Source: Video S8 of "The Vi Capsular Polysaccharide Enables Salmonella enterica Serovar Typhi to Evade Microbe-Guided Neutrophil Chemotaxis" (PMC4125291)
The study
The authors use single-cell experiments to compare how neutrophils behave when different bacteria are brought near them in serum, and test the roles of the Salmonella Typhi Vi capsular polysaccharide and of complement.

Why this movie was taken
It is the mouse-cell test of a S. Typhi mutant without the Vi capsule (ΔtviB-vexE, capsule biosynthesis and export genes deleted); a companion movie uses the capsulated wild type. One mouse neutrophil (blood pooled from BALB/c mice) is held by suction at the tip of a micropipette in medium containing mouse serum. Bacteria are immobilized with laser tweezers and moved close to it. At the end the neutrophil is released by relieving the suction. Transmitted-light greyscale video, single panel, no fluorescent marker described. No clock or scale bar is seen in the first and last frames; frame interval and scale are not given. The pipette is not obvious in those two frames.

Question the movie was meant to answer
Does the mouse neutrophil respond to nearby non-capsulated bacteria, and if so, how and where on the cell?

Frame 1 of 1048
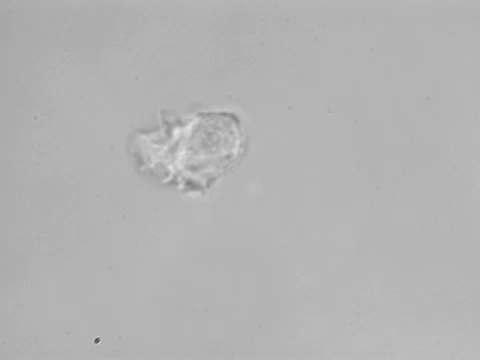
The neutrophil is a chemotactic phagocyte, and the experiment asks whether it can sense *S.* Typhi lacking Vi before touching it. In other work, serum complement deposits C3b on exposed bacterial surfaces, and further cleavage releases C5a, which diffuses away. C5a receptors signal through Gi, PI3K and Rac to drive Arp2/3-dependent actin assembly, pushing out a pseudopod where receptor occupancy is highest. Formyl peptides from the bacteria could act similarly. C3b and its fragment iC3b also opsonise bacteria for uptake through complement receptors. In human serum, Vi inhibits IgM binding and complement deposition, although removing it did not measurably raise bulk C5a (PMC12068720), so a stronger local C5a signal around the mutant is an expectation, not a given. A trapped bacterium acts as a movable source, so a true response should form on the facing side and follow it.

For now the neutrophil is alone and already active. It is not a resting sphere: a rounded, granular body carries irregular folds and ruffles along one flank, which suggests ongoing actin protrusion, perhaps from handling or serum priming. This uneven baseline means that ruffling alone will not count as a response. No pipette is evident, so the cell is probably not yet held. The one dense speck far from the cell sits at the same place in the companion recording of the capsulated strain, so it is dirt in the light path, not a bacterium. No directed response can be judged yet.

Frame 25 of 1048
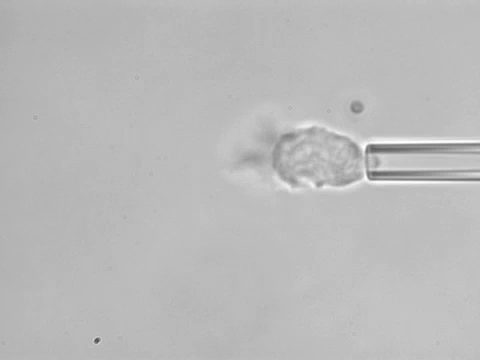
The neutrophil is now gripped by gentle suction, with only a small tongue of cell drawn into the pipette, and its pre-existing polarity is being reorganised. Just after capture, a rounded granular body sits at the mouth while a folded, ruffled front extends obliquely away, probably driven by continuing actin assembly. That front then swings toward the pipette axis, and the distinct body and front merge into a compact, crinkled oval. Blurred lobes remain at the free end, so part of the front may have tilted out of focus rather than retracted.

A round, dense particle, probably the trapped bacterium, was first held well beyond the free end and has since been moved to the cell's flank near the pipette, without touching. No pseudopod yet points at it. The reshaping could reflect a weakened original front as the signal source moved, but spontaneous ruffling or suction could also explain it.

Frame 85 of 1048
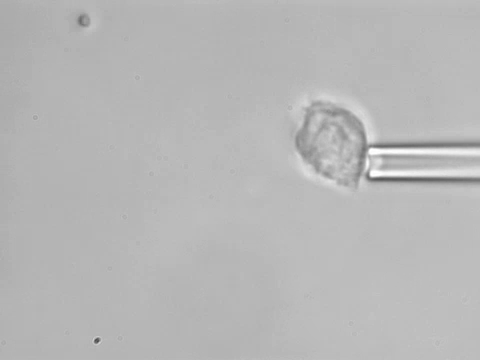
The neutrophil shifts its protrusive front from the pipette axis toward the flank where the probable bacterium is held, fitting early chemotactic steering but not proving it. The free-end lobes first splay into two folds and then give way to protrusion on the bacterium's side, while the body rounds up. As focus changes, this front sharpens into a broad, crinkled pseudopod beside a granular body, supporting the earlier guess that part of it lay out of focus rather than having retracted.

C5a diffusing from the bacterium could bias Rac-driven actin assembly this way, but the front leans to one side of the particle and never touches it, so spontaneous turning remains possible.

The same bacterium is then drawn straight back from the flank and carried far off beyond the free end. As it leaves, the elongated cell shortens and its ragged front stays on the old side without growing further, as expected if a nearby source was sustaining it. In human neutrophils, pseudopods begin retracting within seconds when the target is removed (PMC5445147). A small point beside the pipette may be a uropod. Whether the front advances along the new direction is a better test.

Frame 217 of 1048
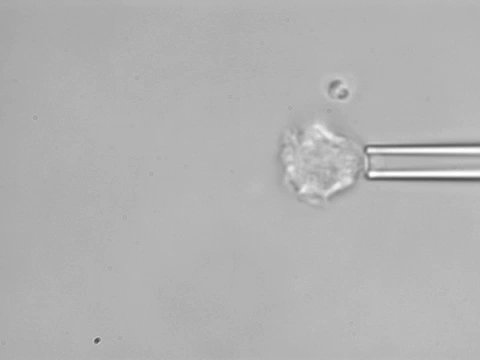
The neutrophil follows the source to its opposite flank and builds a front facing it almost directly, which strengthens the case for remote sensing. Once the bacterium has been carried round, the cell first rounds up and puts out a small lamella beside the pipette, on the facing side. The point I suggested was a uropod is therefore more likely the start of this lamella. It shrinks, a thin spike forms at the free end, and folds then sweep toward the bacterium and grow by about frame 139 into a broad, ragged pseudopod on its side. The trap gains a second bacterium at about frame 131, during this growth, so the signal probably strengthened mid-turn. With human neutrophils, single trapped bacteria went unrecognised without contact while clusters were sensed (PMC5445147).

The front then leans toward the free end, just before and while the resulting doublet is carried round beyond it to the first flank. There the turn stalls: the front splits into two lobes, one near the free end and one lingering on the old side, and these give way to ruffles around much of the edge, including the side facing the doublet.

Old Rac-actin activity probably decays while new activity competes with it, delaying the turn. A focus change exaggerates the final ruffling, no contact is seen, and spontaneous turning is not excluded.

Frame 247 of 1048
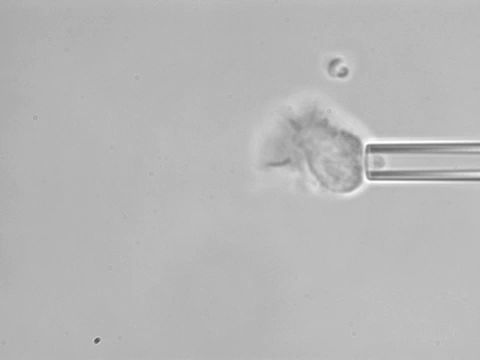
The neutrophil now swings its front round toward the doublet, another clear turn toward the source, but only after a lag. At first the front strengthens on the wrong side: the flank facing the doublet smooths while spiky lamellae grow from the free end and the far flank. The facing-side ruffles I noted in the previous frame were therefore not yet a lasting turn. Folds then spread across the free end, those on the far flank disappear, and that flank rounds into a smooth body as a ragged pseudopod forms obliquely toward the doublet.

The front thus seems to walk around the cortex rather than arise anew opposite the target. Probably the higher C5a level on one edge biases Rac-driven actin assembly there, while the other edge loses it and RhoA-myosin tension rounds it up.

The doublet is finally moved a little farther away, untouched. Focus darkens the folds, but their relocation is real. Spontaneous turning is less likely, not excluded.

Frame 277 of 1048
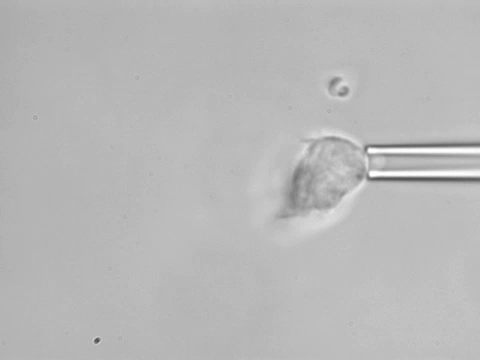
The neutrophil loses its front on the doublet's side and swings it round to the far flank, so the oblique alignment of the previous note did not last. With the doublet still at its more distant position, the front first splits into a ragged lobe on the facing side and a forked one at the free end. The facing lobe then shrinks to short spikes, while folds gather toward the far flank. The facing flank becomes smooth and rounded, leaving a thin spike at its edge, and the cell tapers obliquely away from the doublet.

The turn began before the doublet was brought partway back, so that move did not cause it. Moving the source away probably flattened the C5a gradient, letting Rac-actin activity at the competing lobe win. Receptor desensitisation or spontaneous wandering could also explain it. A broad pale halo suggests some thin front lies out of focus.

Without contact, the nearer doublet now tests whether the front can be recalled.

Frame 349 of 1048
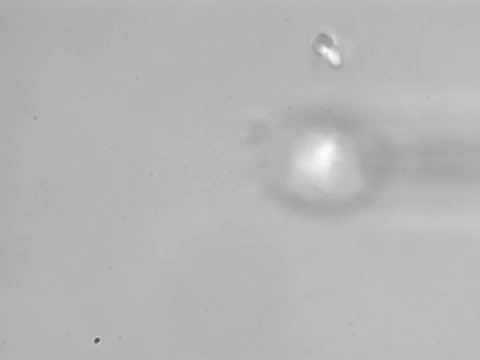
The neutrophil is recalled by the nearby bacteria and makes a strong, well-aimed response. The front first lingers on the far flank, with a smooth body facing the target. At about frame 299 the trapped doublet changes shape, probably by gaining another bacterium, and by 303 a ragged pseudopod is visible on the facing side. The far-flank front then shrinks to a thin spike and a small tuft. The granular body shifts into the new front, which keeps extending as the bacteria are drawn back, with no contact seen.

This fits local C5a-receptor signalling starting new Rac-actin growth, perhaps helped by a larger source. The old front probably loses the competition for actin regulators while myosin contraction pulls the body forward. I suggested that fronts walk around the cortex; this one seems to arise separately on the facing side, though a faint haze there beforehand, and a focus shift as it appears, suggest it began out of focus. Repeated re-aiming makes chance less likely, but C5a and formyl peptides remain indistinguishable here.

The cell and pipette are finally defocused while the bacteria stay sharp, so the current front cannot be judged.

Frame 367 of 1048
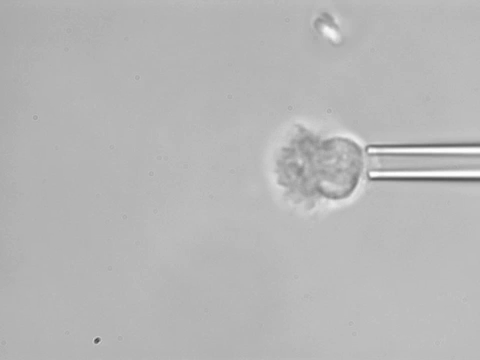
The neutrophil is still strongly polarised, but its front no longer points at the bacteria. Once it returns to focus, a broad, spiky pseudopod caps the free end, splaying toward both flanks, while the smooth, granular body sits against the pipette. The well-aimed front from the last interval has therefore shifted or spread, though defocus hid how.

The bacteria stayed sharp while the cell and pipette blurred, so the cell was probably held at a different height, farther from the source than it looked. A weaker C5a gradient would let Rac-driven actin assembly continue without steering it, while suction perhaps favours a front opposite the pipette.

A free rod, probably an untrapped bacterium, appears briefly beyond the far flank, and blurred passing objects may be others. Such stray bacteria could add competing attractant and blur the directional cue. The trapped group is finally moved slightly farther away, without contact, so this free-end front gives a baseline for the next approach.

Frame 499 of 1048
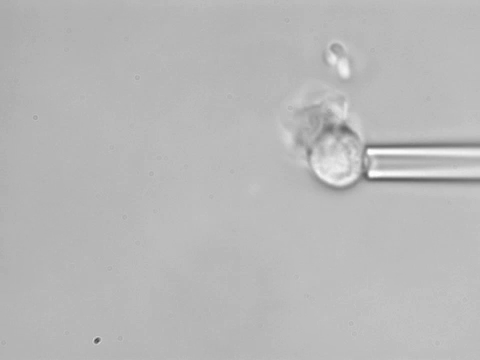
The neutrophil is recalled toward the bacteria again, this time turning stepwise while the source stays almost still. After the group is brought closer, the front first swings the wrong way, to the far flank. It then spreads across the free end, with a spiky tuft toward the bacteria, narrows to a forked pseudopod on that side and broadens into a ragged front. The body meanwhile becomes a smooth sphere on the opposite side, losing the small ruffles that briefly lined its far flank.

This sequence supports the front walking around the cortex, my earlier idea, over arising anew opposite the target. Probably C5a-receptor signalling favours Rac-driven actin at the front's nearer edge, while the other edge loses it and myosin tension rounds up the rear.

The bacteria are finally drawn back slightly, yet the front leans further toward them, untouched. Its tip is partly out of focus, so its full reach is uncertain. A second recall after approach makes spontaneous turning less likely, though the initial wrong turn shows the cue does not fully control the front.

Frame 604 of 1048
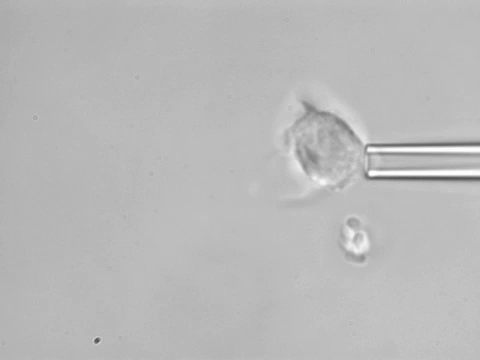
The neutrophil first aims at the bacteria, overshoots, and then takes that front apart when they change sides. While the source stays on the original flank, growing into a cluster as more bacteria join the trap, the ragged pseudopod narrows into a column pointing almost at it. The column then tilts past that line and begins to fan out over the pipette while the cluster is still in place, so aim is lost before the source moves. The pipette and rear of the cell lie out of focus just then, so a height mismatch may have shifted the gradient. The fan persists as the cluster is carried in a wide arc beyond the free end to the opposite flank, so actin assembly outlasts the close cue.

The front next spreads toward the free end, shrinks to spikes and ruffles, and the body rounds up. A smooth lobe swells at the free end, slides toward the cluster's side and opens into a thin, blurred sheet, so it was probably a lamella rather than a pressure-driven bleb. Finally only a small spike marks the old side, while the sheet and small ruffles on the facing side slant wide of the target.

Probably falling C5a-receptor signalling starves the old Rac-actin front, freeing components for a new one. A stray body, perhaps a free bacterium, drifts past the free end while the smooth lobe is there and could compete. No contact occurs, and this reversal is only beginning.

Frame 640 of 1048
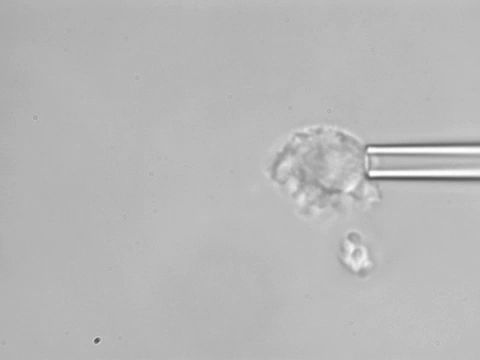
The neutrophil completes the reversal, replacing the remnant on its old side with a broad front facing the cluster. The turn stalls at first: the thin facing sheet is no longer visible, perhaps retracted or out of focus, while the body tapers toward the old side. A small tuft then emerges beside the pipette, on the cluster's side, and extends into a lamella while the old point collapses. Ruffles at the free end next spread along the facing flank and thicken into a ragged pseudopod, leaving two growth zones on either side of the direct line to the target.

The pipette-side tuft grows apart from the free-end ruffles, so walking around the cortex cannot be the only route; local initiation probably contributes. Broad C5a-receptor activation could start Rac-driven actin at several facing sites that later compete or merge. The cluster was drawn back slightly before most of this growth and remains untouched, so contact did not trigger it. Fine crinkles persist around the far edge, so polarity is incomplete, but following the source to the opposite flank strengthens the case for remote sensing.

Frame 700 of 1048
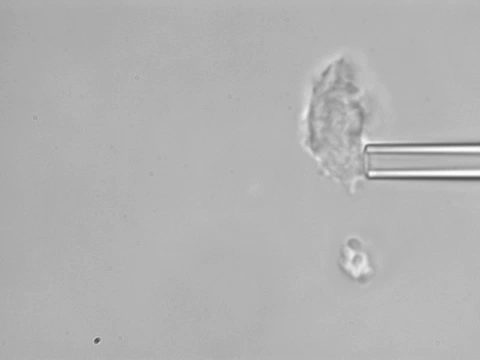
The neutrophil first perfects its front toward the cluster, then abandons it and polarises almost directly away, although the bacteria barely move. A competing free-end lobe shrinks while the facing lamella forks into two points and the far flank becomes smooth. The cell and pipette then defocus while the cluster stays sharp, so the cell was probably shifted in height. When it refocuses, the facing flank is rounded and a ragged pseudopod grows from the free end toward the far flank. The granular body follows it, stretching the cell off the pipette axis, with only a small tuft left near the cluster.

The height change probably weakened or redirected the C5a gradient, letting Rac-driven actin at the competing lobe win while the rear contracted. Receptor desensitisation, spontaneous turning or an unseen attractant source could also explain it. The tuft may be a lingering front or a retracting tail. This reversal tempers my earlier confidence: the cell remains motile, but nearby bacteria do not fix its direction.

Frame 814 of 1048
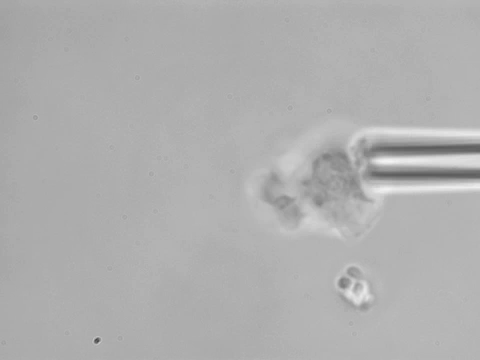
The neutrophil is recalled toward the bacteria once more, although the cluster stays still during the turn. The front swings from the far flank through the free end to an oblique, ragged lobe, while a far-side tuft persists as a rival front or trailing tail. The granular body then streams into the facing front, stretching the cell almost straight at the cluster, which has been drawn back and remains untouched.

This ordered sweep fits C5a-biased Rac-actin growth at one edge of an existing front, with myosin contraction probably pulling up the rear. It also shows that the loss of aim in the previous note was reversible, arguing against lasting receptor desensitisation.

After the withdrawal, the body rounds up and the front shrinks to a free-end lobe, perhaps because the gradient weakened. The cluster is then brought partway back. The cell and pipette are finally defocused, probably by another height change, but a thin sheet with a sharper edge lies on the facing side, possibly a new lamella reaching toward the bacteria's focal plane.

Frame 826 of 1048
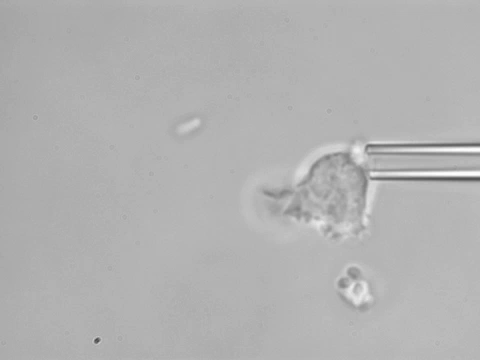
The neutrophil converts the thin facing sheet into a broad front toward the cluster, although the bacteria do not move, so the sheet was indeed a lamella as I suspected. Its outer edge hardly advances. Instead, granular cytoplasm fills in behind it and the edge breaks into fine ruffles, while the free-end lobe shrinks to a thin spike, though surrounding haze means some of it may lie out of focus. The far flank becomes a smooth arc.

C5a-receptor signalling probably first drives a thin Rac-actin sheet; myosin contraction elsewhere may then push the cell body into it as the rival lobe loses actin.

A free rod, probably a bacterium, tumbles past beyond the far flank without drawing a visible protrusion, though its visit is too brief to rule out a weak effect. The pipette, back in focus, contains no obvious tongue of cell, and a small bright bead lies at its lip, perhaps a cell remnant or tether. The hold now looks slight, but the cell has not clearly been released, and contact with the cluster has not occurred.

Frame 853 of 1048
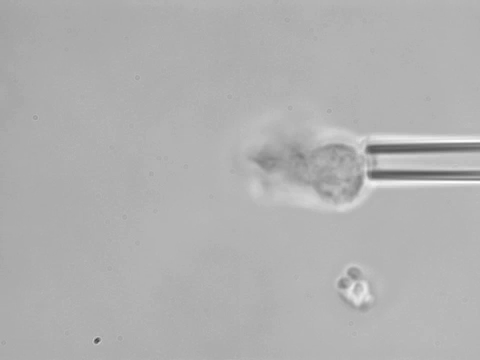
The neutrophil gives up its front toward the cluster and commits to the free end, although the bacteria do not move. The broad facing front first narrows to a ragged point, then only fine ruffles remain near the pipette, and finally that side is smooth. Meanwhile a blurred shadow at the free end grows into a large, pointed pseudopod leaning slightly toward the far flank, and the granular body rounds up against the pipette. That shadow suggests the free-end lobe I described as shrinking was partly hidden out of focus.

The rival lobe probably captured Rac-driven actin assembly while the facing edge lost it and myosin tension rounded the rear. The pipette's repeated focus changes suggest height shifts that could weaken or tilt the C5a gradient; the departing free rod or spontaneous competition are alternatives. A pale sheet on the cluster's side of the free end may be a second, unfocused lobe.

The hold is not failing, as I had wondered: the cell sits squarely on the pipette, probably with a slight tongue inside. No contact occurs.

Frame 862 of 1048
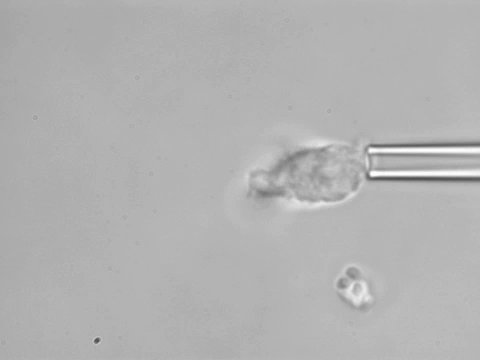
The neutrophil begins to bring its free-end front back toward the bacteria, although the cluster stays still. The pointed pseudopod becomes a ragged front with folds on its far-flank side. Once the pipette's focus has steadied, those folds subside into a smoother ridge while the tip shifts toward the cluster's side. It ends as a narrow, blunt lobe close to where I noted a pale, unfocused sheet, so that sheet was probably a real second lobe that took over.

The granular body, round before, now forms a continuous oval reaching into the front. Refocusing exaggerates this, but myosin-driven flow of cytoplasm into the protrusion probably contributes.

C5a signalling could be favouring Rac-driven actin at the front's nearer edge while the far edge loses it. The pipette refocuses as the cluster stays equally sharp, so a height change may have restored the gradient. The lobe still points mainly along the pipette axis, untouched by bacteria, so this is only a partial turn.

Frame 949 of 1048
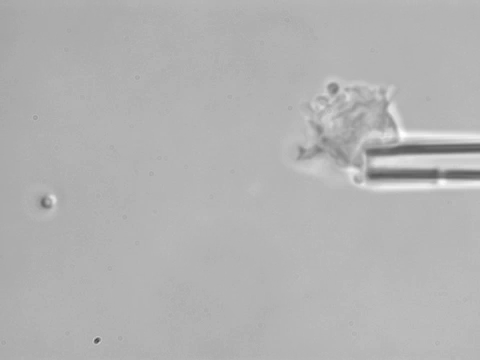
The neutrophil finally meets the bacteria because the cluster is carried onto it, after an approach that produced mixed steering. The free-end front tapers and shortens before the cluster moves, then collapses as the cluster is brought close, leaving a nearly spherical body. Two lamellae then grow mainly on the far flank, one beside the pipette from a tuft already present and one near the free end, before a thin spike forms toward the cluster. Broad C5a-receptor activation could start several Rac-actin fronts, but the growth away from the source shows weak directional control.

From about frame 928 the cluster is moved off the near flank, around the free end and, by 933, against the lamella there. The bacteria stay with the cell: the lamella and the bacteria on it merge with the body and shift toward the far flank, fewer separate bodies can be made out, and the cell becomes ragged all round. iC3b binding to CR3 could mediate this adhesion and start a phagocytic cup, but engulfment is not resolved.

The cell then slips off the pipette mouth and spreads over the pipette wall, with dense bodies still at its edge. It may be crawling on its new contacts, or the hold may have loosened. A separate particle that arrives beyond the free end may be another bacterium.

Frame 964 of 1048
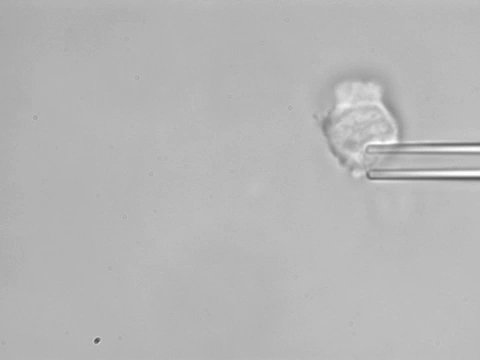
The neutrophil pulls its ragged outline into a compact body with a new broad lobe on the side where bacteria touched it, so contact is followed by local remodelling. The dense bodies at that edge sink level with the outline and become indistinct while the spiky folds around them smooth out. This is compatible with CR3 recognising iC3b on non-capsulated bacteria and Arp2/3-driven membrane drawing them in. Defocus of that edge could equally hide bacteria still on the surface, so engulfment is not shown.

After a height change blurs cell and pipette, a rounded, granular body reappears carrying a pale, two-bumped lobe that lacks coarse granules, with only small tags near the free end. The lobe is probably an actin-rich pseudopod or a cup around the bacteria, though a bleb is possible.

The cell still overlaps the pipette mouth, so its earlier displacement was not yet release. The separate particle beyond the free end leaves the field without drawing a visible protrusion.

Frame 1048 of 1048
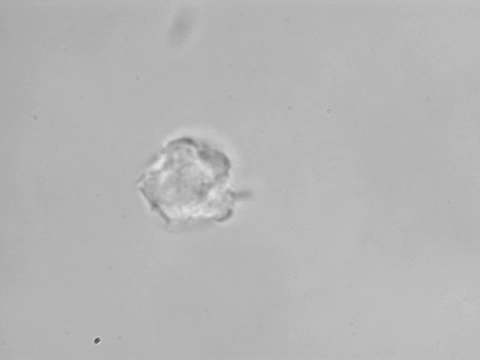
The neutrophil is released and stays active, now carrying what are probably at least two bacteria. After another defocus, the cell lies free of the empty pipette mouth, with thick ruffles and a lobe on the side nearest it. As that lobe comes into focus, two short rods of even width lie side by side on it. One stays attached by its end and points outward, tilting slightly, while the other comes to lie along the lobe's edge and becomes hard to separate from it. Two similar blunt rods make a tether left from suction unlikely and favour adherent bacteria, perhaps held by CR3 binding iC3b.

No cup visibly advances along the protruding rod, so adhesion is better supported than uptake for that one. The other could be partly enclosed or merely pressed flat, and any bacteria already internalised cannot be distinguished from granules. The lobe shortens into a compact, ruffled outline without one dominant front, so Rac-actin assembly continues without suction but lacks clear polarity.

Overall, repeated re-aiming before contact supports sensing of non-capsulated bacteria, with steering that was delayed and often lost. Complement's role needs the study's controls.

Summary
The neutrophil is a chemotactic phagocyte. In other work, complement acting on exposed bacterial surfaces releases C5a, whose receptor drives Rac-Arp2/3 actin assembly at a front while myosin contracts the rear; C3b and iC3b promote adhesion and uptake. Times are frame numbers, since the interval is unknown.

The cell was already ruffled when alone (1) and was held on the pipette by 25. As trapped bacteria were moved around it, untouched, its front repeatedly relocated: an early, ambiguous turn (85), a front facing the opposite flank as the trap gained a second bacterium (by about 139), a slow turn back toward the doublet (by 247), loss of aim (277) and recall (by 349). It was recalled again by 499, overshot the cluster, dismantled that front after the cluster was moved to the opposite flank (by 604) and built a new one there (by 640). It turned away (700), was recalled (by 814), and lost aim again (853). The cluster was then carried onto the cell (by 933) and stayed with it, and a local lobe followed (964). The released cell kept ruffling, with probably two bacteria attached (by 1048).

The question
Yes, probably. The mouse neutrophil responds to nearby non-capsulated bacteria before touching them by building ragged, probably actin-rich pseudopods on the facing side, often long enough to stretch the cell. The best evidence is the front that followed the source to the opposite flank (91–143), the recalls (277–349, 367–499), the later reversal (604–640) and another recall by 814. In the companion movie of the capsulated strain, the held cell also ruffles all round but stays compact: its length-to-width ratio never exceeds 1.5, whereas the cell here exceeds that in about a third of the measured held frames. That is one cell per strain, and the source here grew into a larger cluster. Against a simple reading, turns lagged and the front sometimes pointed away (277, 700, 853), often around height changes that hid part of it. After contact the bacteria adhere, but engulfment is not shown. This movie alone cannot identify the attractant. In companion movies with clumps of the mutant, one cell lacking the C5a receptor stays round until contact and then becomes ruffled, and one cell in an entirely C3-deficient setting stays round even when touched, which points to complement and C5a for the distant response.

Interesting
1. The front relocates by two apparent routes: sweeping around the cortex (367–499, before 814) and starting separately beside the pipette (604–640). In human neutrophils the route depends on how the target is moved: slowly repositioned targets are followed, while a wide arc causes retraction and a new pseudopod (PMC5445147). The 531–541 transfer was a wide arc, but the 367–499 sweep occurred with the source almost still. Moderately sure, because defocus could hide connections. Test with a Rac or PI3K reporter and three-dimensional imaging during slow and wide-arc source reversals.

2. Aim is lost while the bacteria barely move (509–529, 640–700, 826–853). Later recall argues against lasting desensitisation; a height mismatch, competing fronts, local inhibition of Rac at an active front (as shown in neutrophil-like cells, PMC10553818) or stray bacteria could explain it. The loss is clear, its cause is not. Test by varying cell height alone, with bacteria-free controls, and by delivering C5a from a micropipette with and without C5aR1 or formyl-peptide-receptor blockers.

3. Clear facing fronts coincide with the trap gaining bacteria (about 131 and 299). With human neutrophils, single trapped bacteria were not sensed without contact whereas clusters were (PMC5445147), so source size may set a threshold. Low to moderate confidence, since a focus change accompanies the second case and the first turn began before the gain. Test by counting trapped bacteria while holding distance and height fixed.

